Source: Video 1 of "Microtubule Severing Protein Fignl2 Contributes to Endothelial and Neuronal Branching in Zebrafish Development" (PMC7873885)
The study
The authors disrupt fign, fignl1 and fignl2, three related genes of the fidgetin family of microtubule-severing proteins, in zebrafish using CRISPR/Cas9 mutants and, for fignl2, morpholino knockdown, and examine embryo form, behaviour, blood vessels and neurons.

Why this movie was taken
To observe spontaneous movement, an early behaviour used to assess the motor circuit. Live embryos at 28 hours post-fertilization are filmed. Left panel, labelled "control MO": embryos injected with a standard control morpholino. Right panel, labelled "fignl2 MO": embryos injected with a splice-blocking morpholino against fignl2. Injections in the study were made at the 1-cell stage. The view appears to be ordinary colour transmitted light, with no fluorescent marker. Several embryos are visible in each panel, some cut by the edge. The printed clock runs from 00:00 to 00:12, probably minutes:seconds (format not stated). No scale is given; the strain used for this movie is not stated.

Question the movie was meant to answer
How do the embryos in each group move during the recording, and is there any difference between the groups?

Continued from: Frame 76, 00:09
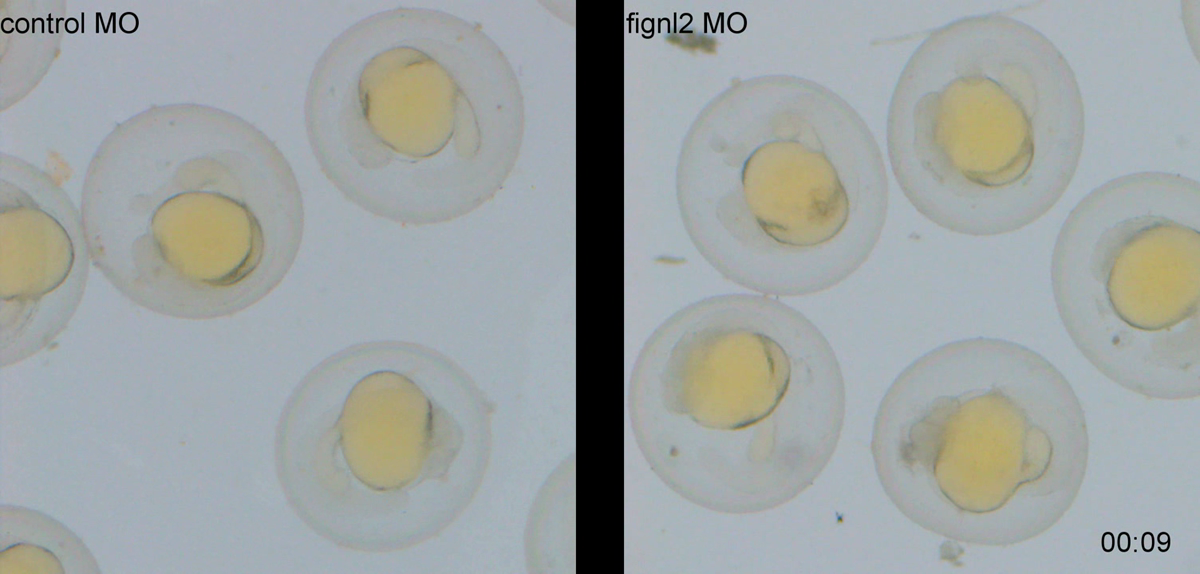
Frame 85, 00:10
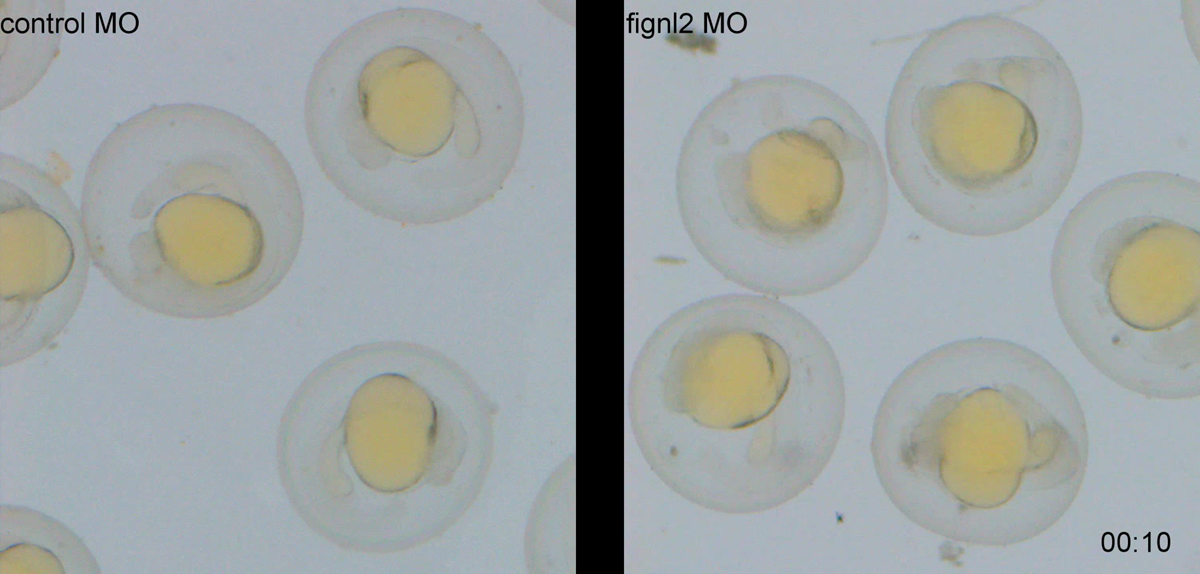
The two upper fignl2 morphants fire again, a little under half a second apart, while the controls rest or finish relaxing. The upper-right one turns first: its yolk rolls over about two steps, so the lobe beneath it moves round to the side, and the pale loop of trunk or tail already beside the yolk swings out toward the chorion wall. It then holds that posture, so muscle may still be pulling or the body may simply have come to rest in it. The upper-left morphant is still until its neighbour has nearly settled, then its yolk turns over two or three steps as a loop of body swings out beside it, and the movement fades by the end of the interval. Separate onsets again fit independent motor circuits.

In the lower control, the curved tail beside the yolk becomes clearer and shifts slightly outward, probably passive uncurling. The left control only settles, and the upper control rests. The lower-right morphant's protruding loop shifts gradually, then moves faster in the last step, perhaps the start of a contraction. The morphants lead again here, but mainly through the same two embryos, so differences between individuals could explain it as well as the knockdown.

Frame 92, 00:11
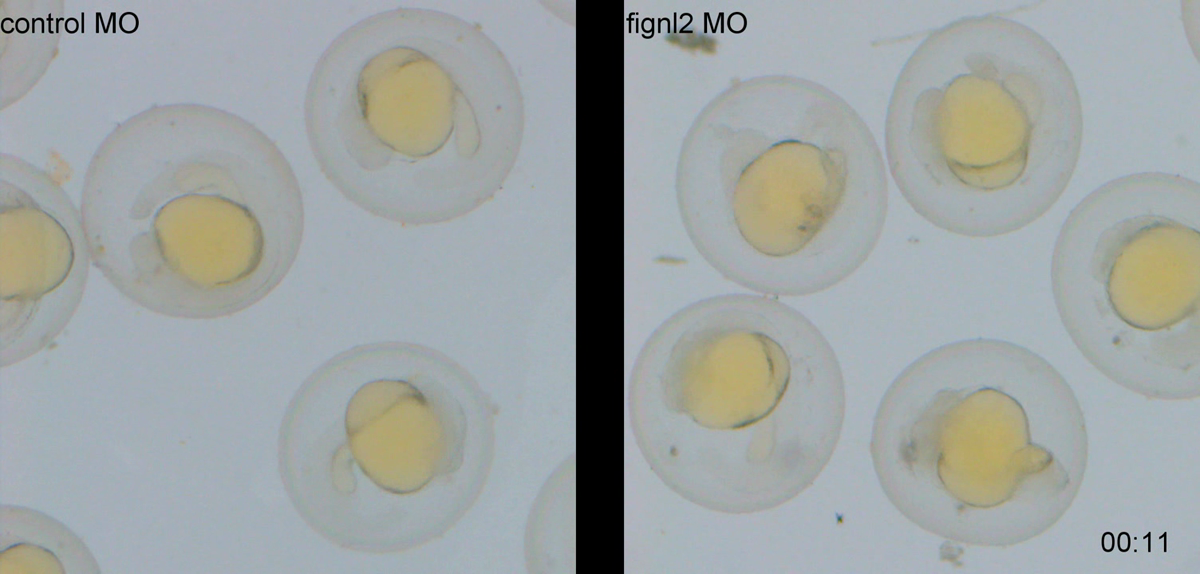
Three fignl2 morphants fire one after another, so repeated coiling in the knockdown group now extends beyond the two upper embryos. The lower-right morphant goes first: over one or two steps its yolk turns and its protruding body part swings down against the yolk, then it holds. This is its second clear turn, about two seconds after its first. The upper-right morphant then rolls its yolk sharply to a two-lobed face and stays there. The upper-left one first shifts as its body loop flattens above the yolk, pauses, and turns rapidly over the last two steps. That earlier shift could be recoil, but the fast turn probably needs a new motor burst.

The lower control also coils again, entirely in the last step, after resting since its tail uncurled. The other two controls and the lower-left morphant remain still. More morphants than controls are active here, but the control's turn is just as abrupt, so any difference looks more like burst frequency than contraction speed, and this sample is too small to settle it.

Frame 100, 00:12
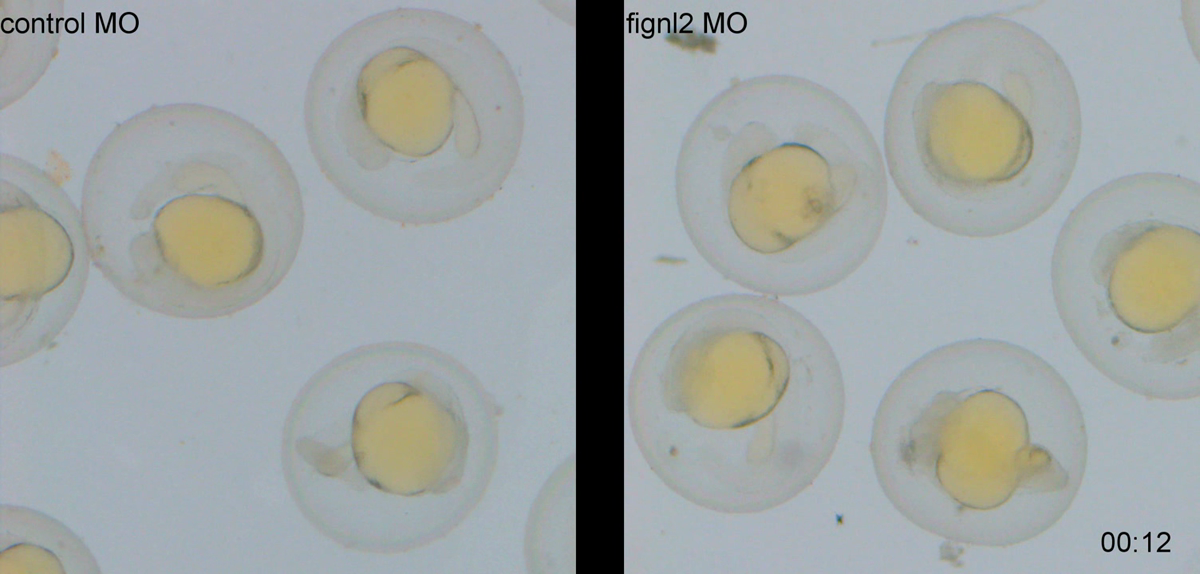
The lower control is carrying its latest coil through in two phases, so its motor circuit and muscle produce a sustained movement, not just a twitch. Its yolk turns and its tail folds up beside it early on. The embryo then holds this posture for a few frames before the tail extends toward the chorion wall. The second phase could be a counter-bend or release of the folded trunk as drive ends.

The upper-right fignl2 morphant rolls gradually out of its two-lobed posture, probably relaxing, then turns further in the last step, perhaps with a weak new burst. The upper-left one keeps turning in small steps, mostly as recoil. The other fully visible embryos rest.

Across the recording, the two upper morphants moved most often, but the other two were far quieter and controls also coiled repeatedly. Knockdown therefore leaves spontaneous coiling intact and possibly more frequent; a firm comparison needs more embryos and longer counts.

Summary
At 28 hours, zebrafish embryos bend their trunks spontaneously inside the chorion. Other studies attribute this coiling to spinal pacemaker interneurons that drive motor neurons and trunk muscle through gap junctions (PMC8492062). Here yolk turns and tail swings reveal it; nerve activity is not visible.

Both groups move from the first second. The upper-left and upper-right fignl2 morphants turn about ten and nine times, at intervals of roughly 0.9 to 1.7 seconds. The lower-left morphant makes one clear turn, just before 00:02, and nearly holds its posture from 00:04. The lower-right morphant makes a small turn at 00:06 and clear ones near 00:08 and 00:10.

The upper control coils at 00:00 and near 00:05, the left control three times between 00:04 and 00:08, and the lower control near 00:08 and from 00:11 to 00:12. A control cut off by the lower edge also turns, near 00:01 and 00:03. Many turns in both groups start abruptly and end in slower settling, fitting brief contraction followed by recoil. Onsets are mostly staggered, with a few coincidences, so each embryo's own circuit probably sets its timing.

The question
The movie answers partly. Embryos in both groups coil, with fast turns, pauses and repeats, so fignl2 knockdown does not abolish spontaneous movement.

The morphants moved more often in this sample: about 23 turns in four fully visible morphants against about 7 in three controls, or nearly six against a little over two per embryo in 12 seconds. Nineteen of the 23 came from two morphants, however; the other two, with one and three turns, overlap the controls. The lower-edge control adds two turns, whereas the morphant cut off by the right edge shows none. A higher frequency in some morphants is therefore visible, but so few embryos cannot establish it for the group. Many turns finish within one or two frames, about an eighth of a second each, so contraction speed cannot be compared.

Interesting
First, activity varies widely among morphants. This could reflect uneven morpholino dose, developmental stage or ordinary variation. The variation is clear, its cause unknown. Count coils for several minutes in many stage-matched embryos, measure mis-splicing in each, and compare with fignl2 mutants and rescued morphants.

Second, the turns of the two busiest morphants come in a loose short-long rhythm: gaps of about a second tend to alternate with gaps of about one and a half. Paired bends to opposite sides could produce this, since other studies describe double coils, one bend per side, from about 24 hours (PMC8492062), but the view does not show which side shortens. I am moderately sure of the rhythm, not of the mechanism. Film dechorionated embryos from above at high speed, with motor neuron calcium imaging or electrical recording.

Third, embryos revisit postures. The upper-right morphant swings back and forth between similar postures, and the lower-right morphant's body part draws in by 00:09 and protrudes again by 00:12, as at 00:00. Left-right alternation or chorion confinement could favour a few stable postures. The returns are visible but their cause is tentative; track body curvature with and without the chorion.

